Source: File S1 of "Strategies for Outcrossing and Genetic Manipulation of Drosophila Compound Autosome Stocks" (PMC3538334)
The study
The authors develop ways to bring transgenes and mutations into fly stocks carrying a compound second chromosome, C(2)EN, in which both homologs share one centromere and the arms are twice the normal length. They use one such new stock, carrying a fluorescent histone, to film chromosomes live.

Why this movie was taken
It is one of two movies of mitosis in live third-instar larval neuroblasts, one from a control (wild-type chromosome) strain and one from the C(2)EN strain, both with the same marker. The file has no descriptive caption; from the order in the text this is probably the control, but that is not certain. Cyan is HisRFP (histone H2Av-mRFP1), which labels chromosomes and nuclei. Single panel, fluorescence only. 23 frames; the printed clock (h:min:s) runs from 0 to 8 min 31.6 s, so about 23 s per frame on average. Scale not given.

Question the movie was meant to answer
How do the chromosomes move and separate during division in a larval neuroblast, as a basis for comparing normal chromosomes with C(2)EN?

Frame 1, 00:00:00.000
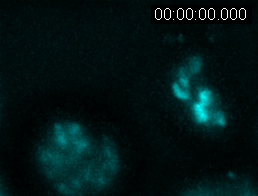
The cell beside the large round nucleus is in mitosis, with its chromatin packed into short, dense bodies, and a nearby cell is still in interphase or at most very early prophase. Both are in a third-instar larval brain, where neuroblasts divide repeatedly, typically asymmetrically, to renew themselves and bud off a smaller ganglion mother cell. H2Av-mRFP1 sits in nucleosomes, so its brightness reports how tightly DNA is packed. The spindle, kinetochores and cell cortex are unlabelled and must be inferred from how chromosomes move.

A normal fly cell has four chromosome pairs: the sex chromosomes, two large autosomes and the tiny fourth. Kinetochore microtubules bring them to the spindle equator, and once all are attached, separase cuts cohesin and the sisters part. In C(2)EN, double-length arms on a single centromere must clear the same midzone, so arm behaviour in anaphase is the key comparison. This is probably the control strain.

The condensed chromosomes form an uneven, oblique band of lobed clumps with a gap, and no two matching sets are evident, which suits late prometaphase or a loose metaphase plate. The gap may be chromosomes lying out of focus. The neighbouring nucleus keeps a rounded outline with dim, patchy chromatin, a useful uncondensed reference.

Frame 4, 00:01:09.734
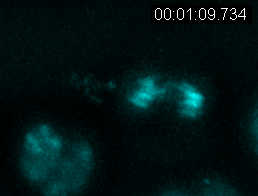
The neuroblast has crossed into anaphase: its sister chromatids now form two separate masses moving toward opposite spindle poles. The chromosomes first drew into a more compact group by 23 s, then spread along a new axis by 46 s, probably as the sisters began to part, and were clearly split by 1 min 10 s. The trigger is probably APC/C, which, once the spindle checkpoint is satisfied, destroys securin and cyclin B and so frees separase to cut cohesin.

Blunt projections and a faint haze of H2Av-mRFP1 reach from the two masses into the midzone. These are probably chromosome arms trailing behind centromeres pulled poleward, normal for long arms this early; whether they clear is the test. The opening stage now looks closer to metaphase than to late prometaphase, since separation followed within about a minute.

The neighbouring nucleus stays rounded and patchy, so it has not visibly advanced into mitosis.

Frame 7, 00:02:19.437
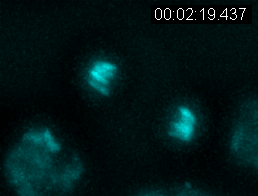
The sister chromosome sets have completed their disentangling and are well into anaphase, with the distance between them roughly doubling in 70 seconds. They parted fastest in the first 23 s and then more slowly but steadily, which would fit early chromosome-to-pole movement giving way to spindle elongation, though without labelled poles the two cannot be separated.

The trailing arms pass the test: H2Av-mRFP1 had left the midzone by 1 min 33 s, and no bridge or lagging chromosome is visible since. Each set is now a bright, packed mass with blunt fingers pointing back toward its sister, as expected if kinetochores lead and arms follow. Clean clearance suits normal-length arms but does not prove the genotype.

The division axis also turned progressively by about 20 degrees while neighbouring nuclei mainly shifted sideways, so the spindle or the whole cell probably rotated. The neighbouring nucleus remains uncondensed; its brighter cap is probably heterochromatin.

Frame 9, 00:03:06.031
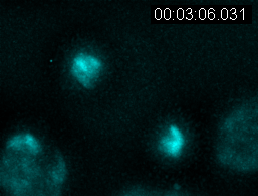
The daughter chromosome sets are finishing anaphase and probably entering telophase. They are still moving apart, but more slowly: their separation grows by roughly a tenth in the first 23 s and less in the next, about a fifth overall. That fits a spindle near the end of its elongation, when antiparallel midzone microtubules run out of overlap to slide, though no microtubules are labelled here.

The trailing arms are being gathered into each mass. The fingers that pointed back toward the sister shorten and blur together, leaving a rounded wedge in one daughter and a thick crescent in the other. Fly neuroblasts do not dismantle their nuclear envelope: a fenestrated one surrounds the spindle throughout mitosis and is resealed around each set about 200 s after anaphase onset (PMC8491657). The gathering seen here, a little over two minutes after the sisters parted, would pack the arms before that seal, although a focus shift could also soften the fingers. The chromatin remains much brighter than in interphase neighbours, so decondensation has barely begun.

The midzone stays free of H2Av-mRFP1. The division axis turns about 10 degrees further, continuing the earlier rotation.

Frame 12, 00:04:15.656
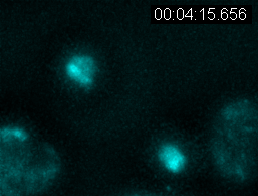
The two daughter chromosome sets are settling into early telophase: spindle elongation is nearly spent and each set is consolidating into one compact mass. They move apart by only about a tenth more, with the smallest step in the last 23 s, and the turn of the division axis fades after a few further degrees.

The division is visibly unequal. A very faint diffuse haze of H2Av-mRFP1, probably histone not bound to DNA, fills a large rounded cell body several times wider than the chromatin mass inside it. One set sits near that cell's far side, while its sister lies outside it with no such haze. The set in the large body is therefore probably the renewed neuroblast's, and the other the ganglion mother cell's, although no membrane is labelled.

In the small cell's set the notch between trailing arms fills in, turning a crescent into a smooth oval. In the neuroblast's set, a denser band appears along one flank beside dimmer chromatin. The brightest part of each tends to lie toward the pole, possibly clustered pericentromeric heterochromatin in the Rabl arrangement known in fly nuclei; tilt could also produce the band.

Neither set has visibly swollen, so substantial decondensation is still ahead, and no chromatin remains in the midzone.

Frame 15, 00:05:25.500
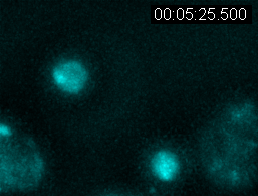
Both daughters are now in telophase, and the spindle has essentially stopped elongating: the chromatin masses move only a few percent further apart, and most of their displacement is shared with the neighbouring nuclei. The main change is now inside the nuclei.

The neuroblast's chromatin progressively swells by about 70% in area into a larger, nearly round disc, and its H2Av-mRFP1 becomes dimmer and more even relative to its sister as the DNA spreads out. The sister also rounds up but grows by only about 30% and stays brighter. The swelling begins roughly four minutes after the sisters parted, soon after the envelope is known to reseal in fly neuroblasts, and there the neuroblast nucleus then expands using a membrane reservoir that the ganglion mother cell largely lacks (PMC8491657). The same imbalance fits here, because the faster-swelling nucleus lies inside the large, faintly hazy cell body; a difference in focal depth could add to it. Neither envelope nor import is labelled.

In the larger nucleus, the dense band shrinks to one persistent focus at the edge. The sister keeps its brightest chromatin on its poleward side, which favours clustered pericentromeric heterochromatin over tilt. No bridge or stray chromosome appears between them.

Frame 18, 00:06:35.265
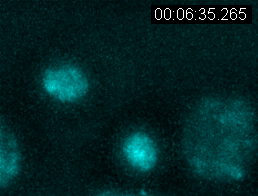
The two daughter nuclei are moving back toward each other while their chromatin keeps decondensing, so spindle elongation is over. Their separation shrinks by nearly a quarter, slowly at first and then faster, far more than any earlier wobble. In the field the smaller nucleus does almost all the moving, but the interphase neighbour beyond it advances the same way by roughly half as much, so tissue crowding explains part of the approach. The faint haze of the large cell also seems to draw back on the side facing the sister, which suggests a change of cell shape. Re-centring of nuclei after cytokinesis, as midzone microtubules disassemble, may supply the rest; tilting of the pair would also shorten the apparent distance.

Both nuclei swell by comparable amounts, the larger by about 40% in area and its brighter sister by about a third, as import through resealed envelopes probably continues. The sister is not catching up, so the larger nucleus still looks like the neuroblast's.

The larger nucleus keeps its bright focus near the poleward edge, although the contrast between its two halves is slight. Its sister's brightest region now lies nearer the centre, so only one daughter still looks polarized. Both remain denser than interphase neighbours, with no chromatin bridge between them.

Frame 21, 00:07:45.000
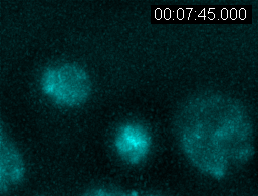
The two daughters are leaving telophase at different rates. The larger nucleus keeps swelling, its area growing by roughly a quarter, and its H2Av-mRFP1 dims relative to its sister as chromatin unpacks, probably with nuclear import through a closed envelope. Its sister rounds up but ends little larger and keeps a dense centre. This widening difference is what neuroblast and ganglion mother cell nuclei are known to show, the first growing extensively after sealing and the second hardly at all (PMC8491657), though no fate marker is present here.

The nuclei draw about another tenth closer, more slowly than before. Nearly all the movement in the field belongs to the smaller nucleus, but the interphase neighbour beyond it advances in the same direction by more than half as much. Most of the remaining approach may therefore be tissue moving in around the small cell, with little left to assign to re-centring; tilt remains possible.

As the larger nucleus dims, its poleward flank stands out more strongly. Late-unpacking pericentromeric heterochromatin would explain it. No bridge joins the daughters, and two streaks outside them appear in only one frame, so they are not evidence of lost chromosomes.

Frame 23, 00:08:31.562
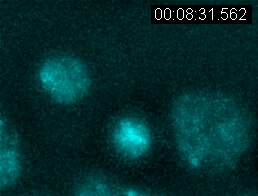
The daughter nuclei have stopped approaching each other and are now slowly reforming as interphase nuclei. Their spacing holds while both drift together with the tissue, so whatever drew them together has finished or paused. The larger nucleus swells a little more, by perhaps a tenth in area, and keeps its brighter poleward flank, which supports late-unpacking pericentromeric heterochromatin. Its sister barely grows and keeps a dense, oblique core of H2Av-mRFP1, so the larger nucleus now covers more than twice the area. Together with the large cell body seen around it earlier, that makes it probably the neuroblast's nucleus and its sister the ganglion mother cell's.

In the large interphase neighbour, a compact chromatin focus at the nuclear edge shifts relative to the nucleus, mostly in the first 23 s. The nucleus may be rotating, or the focal plane may be cutting it differently.

The movie ends with both daughters still denser than interphase. The arms cleared the midzone within about a minute of sister separation, and no bridge or lagging chromosome followed in the imaged plane: a clean reference if this is the control.

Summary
A larval neuroblast uses its spindle to divide replicated chromosomes between two unequal daughters, which then rebuild interphase nuclei. H2Av-mRFP1 shows the chromatin and, very faintly, the larger cell body; spindle, envelope and cortex are inferred. At 0 s the chromosomes were condensed in late prometaphase or metaphase. Sisters probably began parting by 46 s, after cohesin cleavage, and formed two sets by 1 min 10 s. Trailing arms cleared the midzone by 1 min 33 s. The sets separated fast, then more slowly, probably as spindle elongation took over, while their axis turned. Separation levelled off between about 4 min 15 s and 5 min 25 s as each set became one compact mass and then began to swell. Fly neuroblasts keep a fenestrated envelope through mitosis and reseal it about 200 s after anaphase onset (PMC8491657), which fits swelling that starts near 4 min 39 s. The nuclei then moved back toward each other until about 7 min 45 s. By 8 min 31 s one covered more than twice its sister's area and was more evenly unpacked, while the sister kept a dense core. Both still looked denser than interphase neighbours.

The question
The chromosomes part as two coherent sets, probably with kinetochores leading and arms trailing. Arms still reach into the midzone at 1 min 10 s, are clear by 1 min 33 s, and point back toward the sister set at 2 min 19 s. Each set is compact by 4 min 15 s, and no bridge or laggard appears through 8 min 31 s. The companion movie looks quite different: long arms stretch almost unbroken between its two sets from 53 s to 1 min 46 s on its own clock, a gap opens by 2 min 12 s, and tails still project from the sets at about 4 min before being drawn in. That is what double-length arms predict, so this movie is very probably the control and the companion C(2)EN. The double-length arms take roughly twice as long to clear the midzone, yet they do clear. The limits are one cell per strain, congression mostly over at the start, individual chromosomes not identified, and out-of-plane chromatin that could be missed.

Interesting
1. The division is unequal, and so is the unpacking. From about 2 min 42 s a faint haze shows that one set lies in a much larger cell body, and that set's nucleus swells faster, so it is probably the neuroblast's. If the nuclei are spheres, the final volume ratio is only about three to four. Published neuroblast nuclei exceed their sisters about 4.5-fold at sealing and about 37-fold later (PMC8491657), so growth may be unfinished or blur may enlarge the small one. The identity is likely, the ratio uncertain. Test with full z-stacks, Miranda or Prospero markers, and an import reporter.

2. Daughter nuclei approach during telophase, losing roughly 30% of their peak separation between 5 min 25 s and 7 min 45 s. The interphase nucleus beyond the smaller daughter advances the same way by about half as much or more, so tissue crowding and change of cell shape probably contribute; re-centring and tilt are not excluded. In the companion movie the nuclei approach by only about a tenth to a sixth. Confidence in re-centring is low. Track nuclei in 3D with membrane and tubulin markers, then depolymerise microtubules.

3. The division axis turns by roughly 35 degrees between 1 min 10 s and 4 min 15 s, and the chromosome band had already turned by about 25 degrees in the first 23 s. Turning before the sisters part suggests that the spindle or whole cell was already rotating, although the band is irregular. The turn in projection is fairly certain, its origin is not. Image centrosomes with aPKC or Pins, and test Mud mutants.

